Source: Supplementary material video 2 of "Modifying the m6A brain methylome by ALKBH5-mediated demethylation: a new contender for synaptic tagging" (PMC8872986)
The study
The authors use microscopy to ask where m6A-modified RNAs and the proteins that bind or remove the mark (YTHDF1, YTHDF3, ALKBH5) lie relative to synapses in differentiated human neuronal cell lines, at rest and after stimulation with NMDA or KCl. They also map m6A in human brain tissue.

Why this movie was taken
It is a check on the stimulation method. Live TE671 cells (described in the paper as a human cerebellar medulloblastoma line), differentiated with dbcAMP in serum-free medium (dTE671), were loaded with the calcium indicator Fluo4-AM (green, brighter when intracellular calcium rises). The compound for this movie is NMDA (100 µM in the stimulation experiments); the moment of addition is not marked. Single panel, LSM710 confocal, 40×/1.2 water objective, 488 nm excitation. 50 frames; the printed clock runs from 0 to 1 min 57 s, about 2.4 s per frame if evenly spaced (the legend says 90 s). A second printed number runs from 634 to 752; its meaning is not stated. No scale bar is given.

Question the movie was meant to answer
Does Fluo4 fluorescence change in these cells with NMDA application, and if so, when and in which cells?

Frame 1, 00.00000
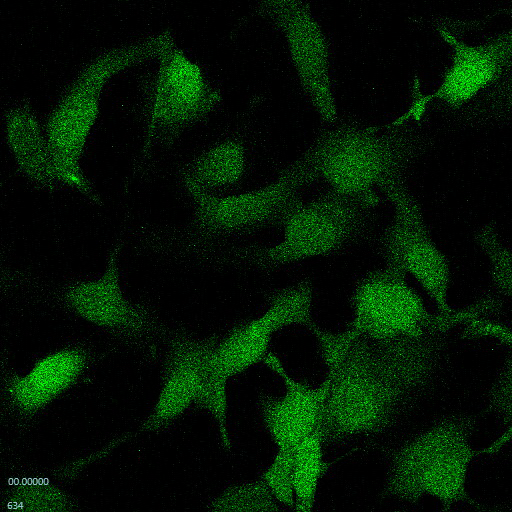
One frame cannot show whether these dTE671 cells are at calcium rest or already responding, because the NMDA addition is unmarked. Fluo4 fills spindle-shaped and polygonal cell bodies and the thin processes that reach toward neighbours, and several compact cells are two to three times brighter than their flat neighbours.

Cells generally hold free cytosolic calcium near 100 nM, about ten-thousandfold below the outside, using plasma-membrane pumps, exchangers and uptake into the ER. NMDA receptors are glutamate-gated cation channels. When agonist and the co-agonist glycine or D-serine are bound, and depolarisation relieves magnesium block, they admit calcium, which ER release or voltage-gated channels may amplify. The experiment asks whether these cells have enough of that machinery to respond. That is not a given: TE671 was first used as a medulloblastoma model but has been reassigned as rhabdomyosarcoma [PMC9325523].

The brighter cells may hold more calcium, but greater thickness or dye loading could explain this equally well, since Fluo4 is not ratiometric. The rounded bright centres of several cells are probably nuclei, which Fluo4 also enters. In the paper's KCl movie, dTE671 nuclei are barely distinct before the response and stand out when calcium rises, so some cells here may already be above rest. Each cell's change from its own baseline is the meaningful measure.

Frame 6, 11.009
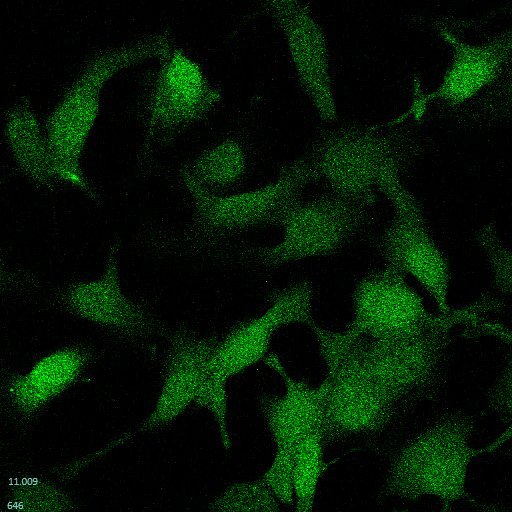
One part of the culture raises its calcium in these 11 s while most cells hold or fall, so there is no population-wide rise. The flat area below the bright rounded cell brightens in its outer part from about 7 s and has doubled its Fluo4 by 11 s, while its brighter nuclear part gains under 10%. The step between the two parts is abrupt, so they are probably two overlapping flat cells, and the outer one is responding. Calcium entry or ER release outrunning the pumps would do this.

The spindle-shaped cell bordering the rounded one also climbs, by nearly 20%, and the rounded cell between them stays level, so nothing shows the signal passing through it.

Other cells lose signal: the branched cell at the upper right falls by about a sixth and one broad central cell by about a third, probably as raised calcium is cleared. A focus shift is a weaker explanation, because a small fixed bright spot on the upper-left curved cell keeps its size and brightness. NMDA could have started the rises, but so could spontaneous release.

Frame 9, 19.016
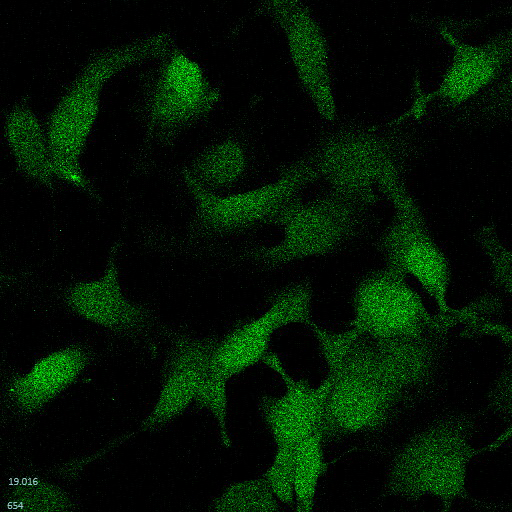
A second cell reaches a calcium peak: the spindle-shaped cell bordering the rounded one rises to about 40% above its starting Fluo4 at 16 s and has begun to fall by 19 s. The nuclear region of the compact upper-left cell makes a smaller rise, and the nuclear part of the flat area peaks at about 16 s.

The outer part of the flat area peaks at about 14 s and loses over half of its gain by 19 s. A rise and decay of this kind mean entry or release has slowed enough for SERCA pumps into the ER and plasma-membrane pumps and exchangers to catch up; in many cells these clear a small load within seconds.

The rounded neighbour holds nearly steady, so no spread through it is visible. The upper-right branched cell keeps dimming and the bright isolated cell starts to fall at the end. Cells are therefore rising and falling at the same time, which fits independent calcium cycles better than one shared cause. Such transients could be spontaneous, and would not by themselves show that NMDA had arrived.

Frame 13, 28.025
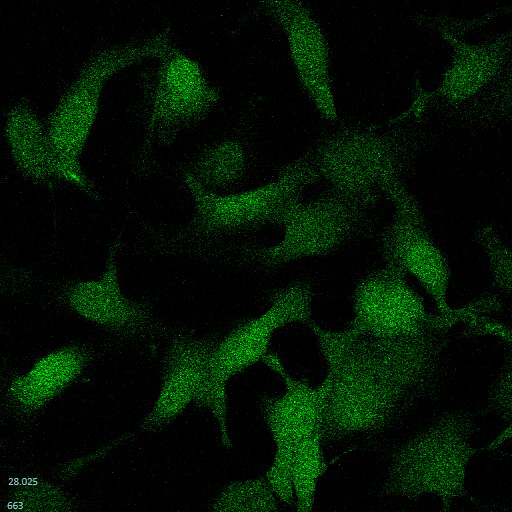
The cells that had raised calcium now clear it, and no new large rise begins between 19 and 28 s. The spindle-shaped cell returns almost to its starting Fluo4, the outer part of the flat area is back near baseline by about 23 s, and its nuclear part fades into the surrounding cytoplasm. In these cells a nucleus that stops standing out probably means calcium is falling there, because the paper's KCl movie shows nuclei becoming distinct as calcium rises.

The largest loss is in the upper-right branched cell. It has dimmed since the first frame and drops fastest here, to about 40% of its starting level. Falling calcium could do this; dye loss or local focus change is harder to exclude in a single cell.

Not every cell falls. The elongated central cell stays about 20% above its start, and the spindle-shaped cell at the top edge begins a small rise. Bleaching or a shared focus drift should not leave such neighbours out, so much of this loss probably is calcium removal outpacing leak and release.

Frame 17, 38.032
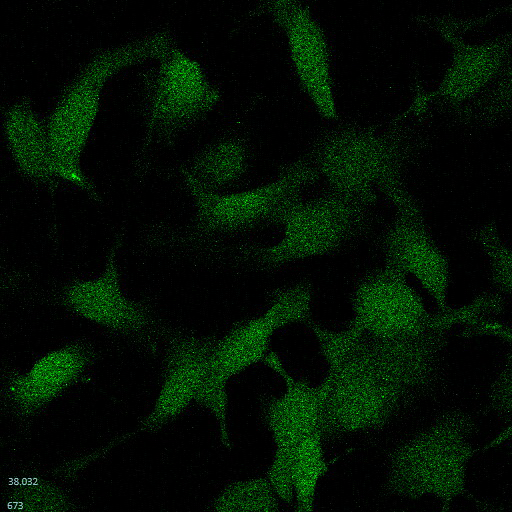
Calcium-related Fluo4 keeps falling in most cells between 28 and 38 s, with removal apparently ahead of entry. The spindle-shaped cell beside the rounded one loses nearly 30%, and the rounded cell, the compact upper-left cell, the isolated cell and the upper body of the forked cell lose about a fifth to a third. Their nuclear regions blend into the cytoplasm as they dim.

Opening NMDA receptors would raise calcium, so this fall is not the expected onset of a response. It would fit recovery from earlier elevations, with SERCA and plasma-membrane export bringing cells back toward rest. Bleaching may add to it, but the far-left cell and the cell at the lower edge hardly change, and the small bright spot on the curved cell stays constant, so bleaching or focus alone is a poor explanation.

The spindle-shaped cell at the top edge goes the other way, reaching about a quarter above its starting level. The outer part of the flat area makes only a slight bump near 33 s and falls again. Single cells remain on their own schedules.

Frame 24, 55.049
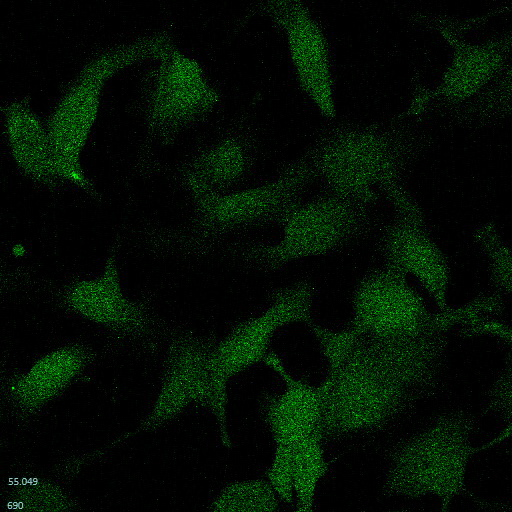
The dTE671 cells reach their lowest Fluo4 at about 50 s, and then the forked cell below the gap starts a new calcium rise. Its upper body and left prong turn upward at about 45 s and have gained about 25–40% by 55 s. The right prong does not follow and is separated by a faint dark seam, so it is probably a different cell. The small central nucleus also begins to brighten.

Elsewhere removal still dominates: the elongated central cell and the lower-left member of the spindle-shaped group lose about a third, mostly by 45 s. A synchronous NMDA response is still absent, and the new rise could be receptor-driven or spontaneous ER release.

A small, round Fluo4-positive body fades in at about 43–45 s in the nearly cell-free area at the far left and moves steadily outward. It is probably a cell fragment or shed bleb carried by the medium, holding dye like a membrane-enclosed compartment. Fluid added with NMDA could have stirred it, but one particle cannot date the addition.

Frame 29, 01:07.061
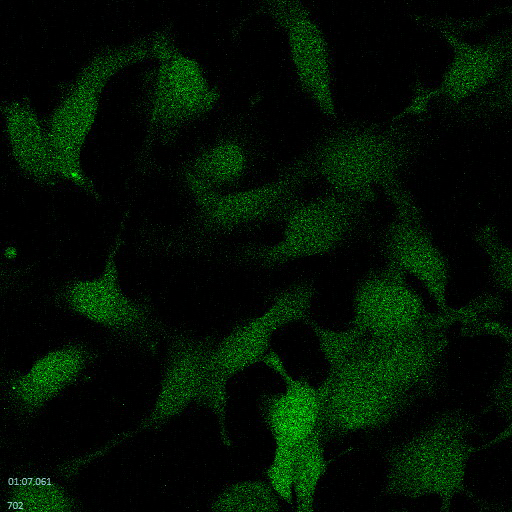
The forked cell's calcium rise becomes the strongest so far: by 67 s the Fluo4 of its upper body has doubled from its low point near 43 s, and the left prong has doubled with it. The rounded upper body, probably the nuclear region, is brightest. Calcium diffuses from cytoplasm into the nucleus, where Fluo4 often glows brighter, so this need not mark the entry site. The adjoining right prong changes little, as a separate cell would.

A ramp lasting over 20 s means influx or ER release is outpacing pumps and exporters. NMDA receptor opening could do this, but so could spontaneous release or mechanical stimulation by added fluid.

Other cells rise over the same seconds. The outer part of the flat area gains more than half, its second rise; the small central nucleus and the triangular cell on the left gain about 30%, and the triangular cell's thin process becomes visible with it. These cells are not all neighbours, and many others stay flat, so this is a loose cluster of single-cell rises and not a population response.

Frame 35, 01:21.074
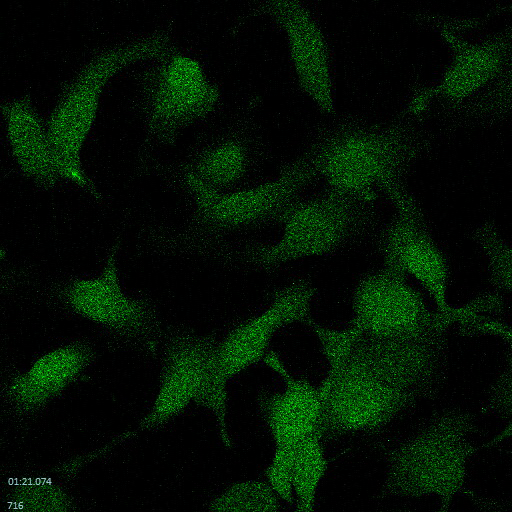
The forked cell passes its calcium peak and begins to recover while several other cells start to rise. Fluo4 in its upper body stays high until about 74 s and has lost roughly 40% of the gain by 81 s; its left prong fades with it. Pumps and exporters are probably now removing calcium faster than it enters or leaves the ER, while nuclear calcium drains back through the pores. NMDA held in the bath could still give this shape if receptors desensitise, but so could one spontaneous release.

The outer part of the flat area falls back over the same period, yet its nuclear part keeps climbing to a peak at about 79–81 s. Two timings in one area support two overlapping cells.

The lower-left member of the spindle-shaped group gains about 40%. The broad central cell and the spindle-shaped cell bordering the rounded one gain over 30%, and the elongated central cell rises more modestly. Nuclear regions become distinct in these cells as they brighten. The culture is now clearly active, but each cell keeps its own time and no ordered wave is visible.

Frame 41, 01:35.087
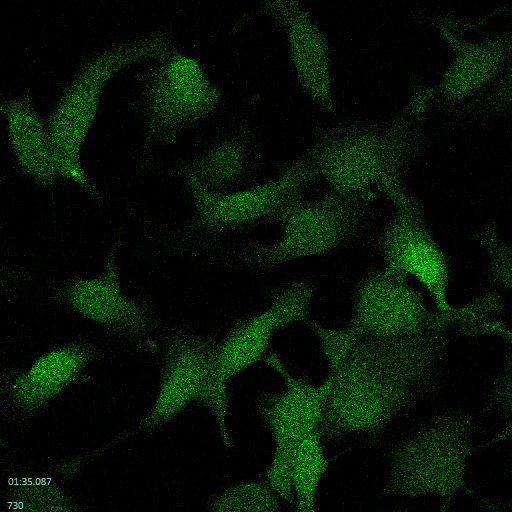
The spindle-shaped cell bordering the rounded one now makes the largest calcium rise so far. Its Fluo4 has climbed since the mid-70s, steepens after about 86 s, and at 95 s is about 2.4 times its low point, most strongly in the thick, probably nuclear part. It is this cell's second rise, about 80 s after its peak at 16 s. The steepening suggests that entry or ER release is outrunning removal, perhaps with calcium-induced release adding to it.

The rounded neighbour dims slightly, so the signal is not visibly spreading between them. Other cells peak in turn: the broad central cell and the right prong beside the forked cell at about 88 s, and the elongated central cell and the spindle-shaped cell above the gap at about 90 s. The isolated cell at the lower left begins its own rise. The small central nucleus and the nuclear part of the flat area fade, as their earlier rises are cleared.

Repeated, staggered rises resemble asynchronous calcium cycling, in which ER stores release and refill. Uneven NMDA sensitivity could also produce staggering, and there is still no synchronous population response.

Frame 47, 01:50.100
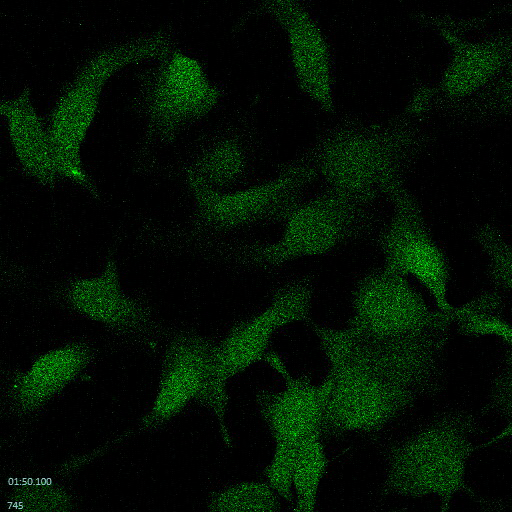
The spindle-shaped cell ends its calcium rise and begins to recover. Its Fluo4 peaks at about 98 s and loses roughly half of the gain by 110 s, although its probable nuclear region is still the brightest part. SERCA and plasma-membrane pumps are probably now outpacing entry or ER release, while the nucleus drains through its pores. The fade is similar in pace to the forked cell's, which fits a shared clearance mechanism but does not identify the calcium source.

The lower-left member of the spindle-shaped group peaks next, at about 100–105 s, at twice the low point it reached near 55 s, and then starts to fall. The isolated lower-left cell peaks at about 95–98 s and fades. A process at the far right edge brightens by about a third between 107 and 110 s with no matching change in the nearby rounded cell, probably a local calcium rise in that process.

The broad and elongated central cells clear their earlier rises. With NMDA addition unmarked, these staggered events remain compatible with patchy NMDA sensitivity or spontaneous activity.

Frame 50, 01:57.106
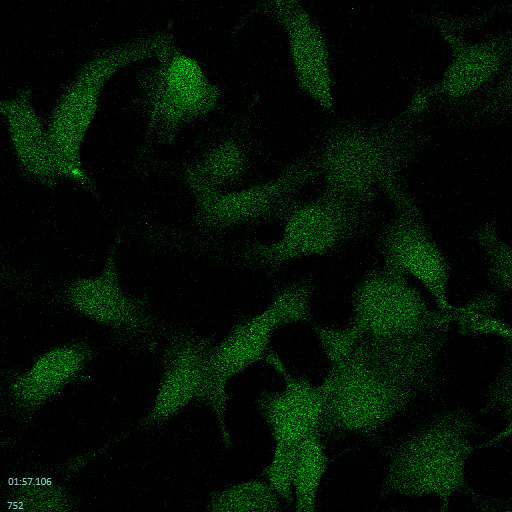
Calcium clearance dominates the final seconds. The spindle-shaped cell keeps falling from 110 to 117 s, and its probable nuclear region now stands only slightly above the rest of the body; it still holds about a third more Fluo4 than at its low point near 50 s. From first climb to this point its transient has lasted about 40 s, as pumping and export slowly overtake entry or ER release. The lower-left member of the spindle-shaped group loses about a quarter, and the process at the far right edge drops back after a rise of only a few seconds.

The compact upper-left cell goes the other way, brightening by about 15% in its rounded, probably nuclear core. This extends a slow climb that began after 55 s, so it is more likely a gradual calcium gain than a sudden late response.

The recording ends after rises in about a dozen cells, at staggered times and without a population-wide jump. dTE671 cells can therefore raise calcium, some more than once, but without a marked NMDA addition or a control, this movie cannot attribute those rises to NMDA receptors.

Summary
DTE671 cells hold cytosolic calcium low by pumping it into the ER and out of the cell. Opening NMDA receptors or releasing ER calcium should briefly outrun the pumps and brighten Fluo4.

Single cells did this throughout, on their own schedules. In the first 20 s the outer part of the flat area doubled (peak 14 s) and the spindle-shaped cell bordering the rounded one rose about 40% (peak 16 s). Mean Fluo4 then fell by about a third, to a low near 50 s. From about 45 s roughly a dozen cells rose again by 30% or more, peaking one after another: the forked cell (69–71 s, twofold), the nuclear part of the flat area (79–81 s), broad and elongated central cells (88–90 s), the spindle-shaped cell (98 s, 2.4-fold) and the lower-left spindle (100–105 s, twofold). Several had already peaked once, 50–80 s earlier. Decays took roughly 10–20 s or more, consistent with pumping and export. No ordered wave crossed the field.

Focus drift and bleaching explain little of this: a small bright spot kept its size and brightness, a few cells stayed level, and many dimmed cells brightened again.

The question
Partly. Fluo4 clearly changes, in many cells and at staggered times, most strongly in the forked and spindle-shaped cells. The paper's KCl movie shows what a synchronous response looks like in these cells: nearly all brighten together within about 10 s. Nothing like that happens here.

The movie does not show that NMDA caused the changes. Addition is unmarked and there is no vehicle or antagonist control. The second printed number advances about 2.4 per stored frame in both movies, so it is probably an acquisition frame count. Starting at 634, at about one per second, it suggests an excerpt beginning some ten minutes into a recording, with NMDA possibly added earlier.

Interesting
The spindle-shaped cell and both parts of the flat area each peak twice, 50–80 s apart, as if ER stores release and refill. Metabotropic glutamate receptors drive such oscillatory release in human oligodendrocyte progenitors [PMC9007940]; whether anything similar acts here is a guess. Longer baselines before NMDA, an NMDA antagonist and ER store depletion would separate receptor-driven from spontaneous cycling.

The upper-right branched cell is bright at 0 s, falls to about a third by 45 s and hardly recovers. It may be finishing a calcium response begun before the excerpt, although dye loss could do this. Confidence is low to moderate. Earlier frames and a ratiometric dye would test it.

The far-left cell extends a pointed tip from its outer end, which grows from about 45 s to about 105 s, and a second small tip follows. With focus apparently stable, a growing protrusion is more likely than an existing one entering the section. Membrane-labelled z-stacks with and without NMDA would show whether calcium matters.

